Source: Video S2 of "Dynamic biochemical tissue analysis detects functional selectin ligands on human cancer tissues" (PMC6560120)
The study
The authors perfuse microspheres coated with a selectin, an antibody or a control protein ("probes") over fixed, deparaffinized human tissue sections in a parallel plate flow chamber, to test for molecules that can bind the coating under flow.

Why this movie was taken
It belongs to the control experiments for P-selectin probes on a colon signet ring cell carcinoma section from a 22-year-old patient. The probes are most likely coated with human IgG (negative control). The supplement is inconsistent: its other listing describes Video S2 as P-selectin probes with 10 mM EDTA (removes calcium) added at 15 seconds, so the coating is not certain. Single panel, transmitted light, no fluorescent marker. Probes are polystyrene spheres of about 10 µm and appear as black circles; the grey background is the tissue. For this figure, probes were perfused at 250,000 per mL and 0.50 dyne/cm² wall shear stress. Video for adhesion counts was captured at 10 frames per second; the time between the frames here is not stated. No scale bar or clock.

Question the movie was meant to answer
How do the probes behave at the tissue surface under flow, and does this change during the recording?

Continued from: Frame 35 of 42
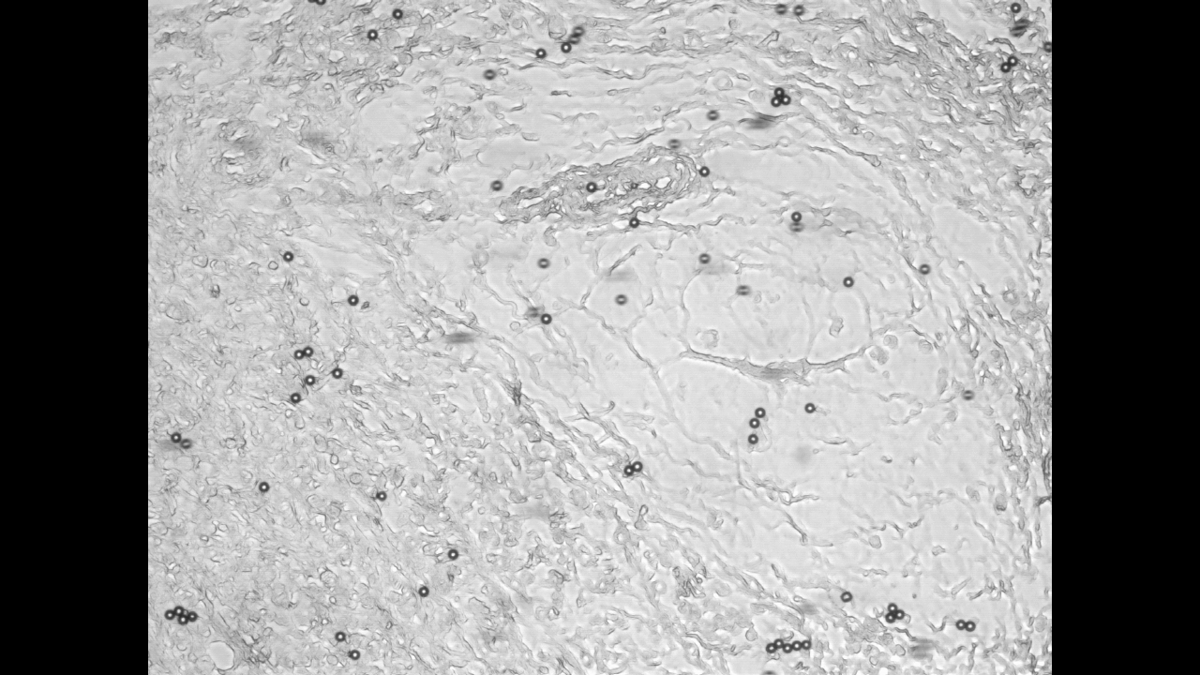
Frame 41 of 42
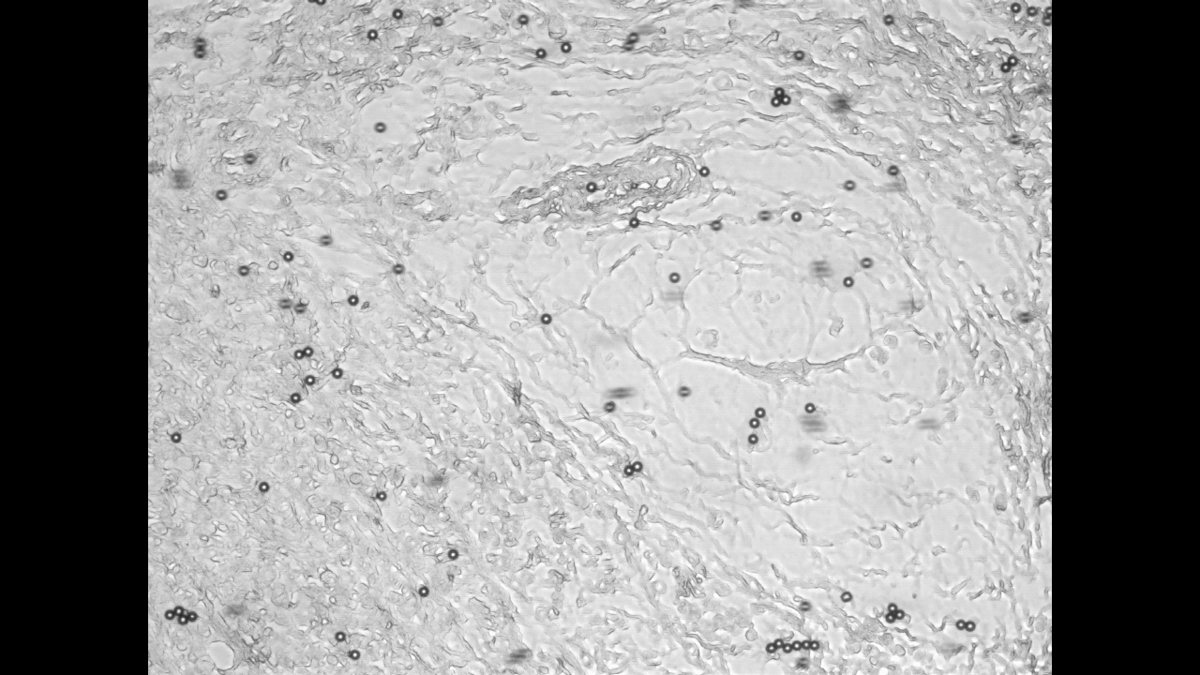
The tissue still yields no confirmed capture, but the last arrival is worth flagging: a single probe now lies against the upstream end of the held row near the lower edge, making five beads look like six. It came in at about 4.5 bead diameters per frame, then 4, so it has just touched and has yet to show it will stay.

Both contacts left pending have cleared. In the pale area, one probe passed the held bead and another the held column, neither pausing.

Travellers I can follow, slow and fast alike, have lost on average just under a tenth of their speed, individual beads between almost nothing and about a sixth. The change is shared over stroma and pale tissue and is about the size of the dip that reached its low near frame 18 and then reversed, so it suggests fluctuating pump flow or uneven frame timing rather than bonding. All the arrested beads I can follow remain: lasting nonspecific holding is still likeliest, without EDTA-like release.

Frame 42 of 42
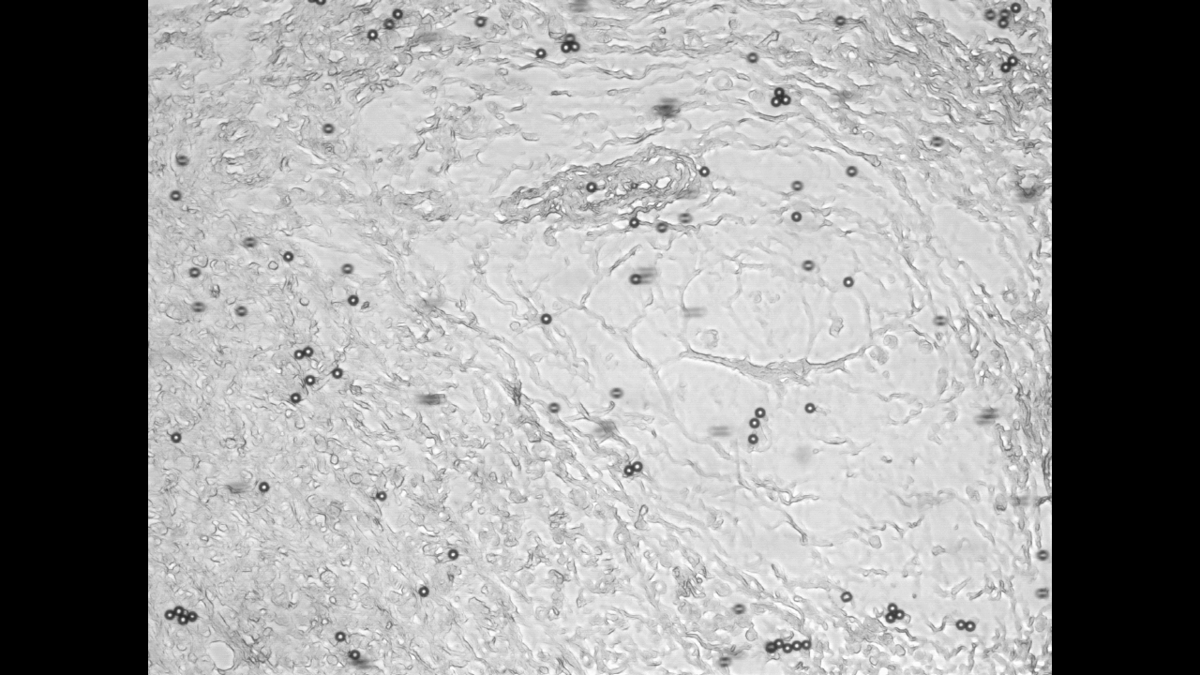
The tissue ends the recording without one confirmed capture. The probe against the lower-edge row did not stay: it advanced about 4 bead diameters along the five held beads, its earlier pace, and now overlaps the downstream end bead. Neither tissue nor held beads gripped it visibly.

Other slow probes also covered about 4 diameters and most singles 4 to 6.5, so there is no clear further slowing. Blurred probes, probably higher in the stream, moved about 15 to 17, so flow persists. A travelling pair has reached a held bead in the upper stroma, making an apparent trio, but the movie ends before that contact can be tested.

All the arrested beads I can follow remain. Firm holding without visible rolling, new capture or release favours lasting nonspecific adhesion or trapping, as expected for IgG. It cannot identify the coating: P-selectin beads held by calcium-independent contacts could also resist EDTA, and without a clock I cannot tell whether 15 seconds was reached.

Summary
The tissue is fixed and dead, so only glycans and mucins that survive processing could bind a coated probe, and shear pulls on any bond that forms. No clock is shown, so times are frame numbers. From frame 1 to 42, roughly 50 probes stayed at the same places on stroma, the pale area and the compact structure, while others kept flowing past. Near-surface singles moved about 4 to 6.5 bead diameters per frame and clumps up to about 10, with occasional faster ones. Blurred probes, probably higher in the stream, covered 15 to 27. Many travellers touched held beads, but every contact I could follow up ended in passage, including the best candidates at frames 6–7, 22–23 and 41–42. Some contacts brought a brief lag and two a marked speed-up, which looks like collision rather than bonding. I saw no rolling and no release. Traveller speeds drifted together by about a tenth, falling to frame 18, recovering by 35 and falling again by 41, probably from flow or frame timing.

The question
Partly answered. Probes are either firmly held or skim past, with no visible capture, rolling or release, and this did not change. Frames 1, 6, 16, 22 and 42 show the same held beads among changing travellers. The companion movies of the same region sharpen this. In the P-selectin movie (S1) about 400 probes lie at the surface and most creep downstream in a stop-and-go way, only about a fifth keeping their places over 37 frames; here the held set stays complete. In S3, the other control, almost nothing is held between its first and last frames. So these probes do not behave like P-selectin probes with calcium. Whether they carry IgG or P-selectin already in EDTA stays open: in S5, from the 48-year-old, the count of probes drops by more than half between frames 157 and 189, as EDTA release would, and the listing that calls S5 the EDTA movie also calls S2 one. The 15-second mark cannot be placed. At 10 frames per second the movie would last about 4 seconds, but free beads near a wall at a shear rate of 50 per second move only about 90 µm per second for 6 µm beads in simulation (PMC2787012), somewhat faster for larger ones, which would stretch it to roughly 15. Bonds shorter than a frame would be missed.

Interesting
1. Held probes never crept or let go, unlike those in S1. They may be stuck to exposed protein, trapped in the rough section, or held by many bonds. Persistence is certain, cause unknown. Test: raise shear stepwise, and compare uncoated, IgG and P-selectin beads with and without EDTA.

2. Held beads often form groups, yet travellers touching them did not join. They may have settled as clumps, or marked sticky patches; I moderately favour clumps. Test: film the initial loading, wash, reperfuse and see whether the same sites refill, then stain those sites for mucins and sialylated, fucosylated glycans.

3. Contact could speed a probe up. A single leaving the held column went from about 4 to 8–9 diameters per frame (frames 21–26), and a pair went from about 7 to 11 (frames 20–22), while slow singles elsewhere kept a steady pace over stroma and pale area alike. Probes are probably bumped up into faster fluid and not braked by either surface; I am moderately sure, since height was not measured. Test: film from the side or at a known faster frame rate, and repeat with verified P-selectin beads before and after EDTA.

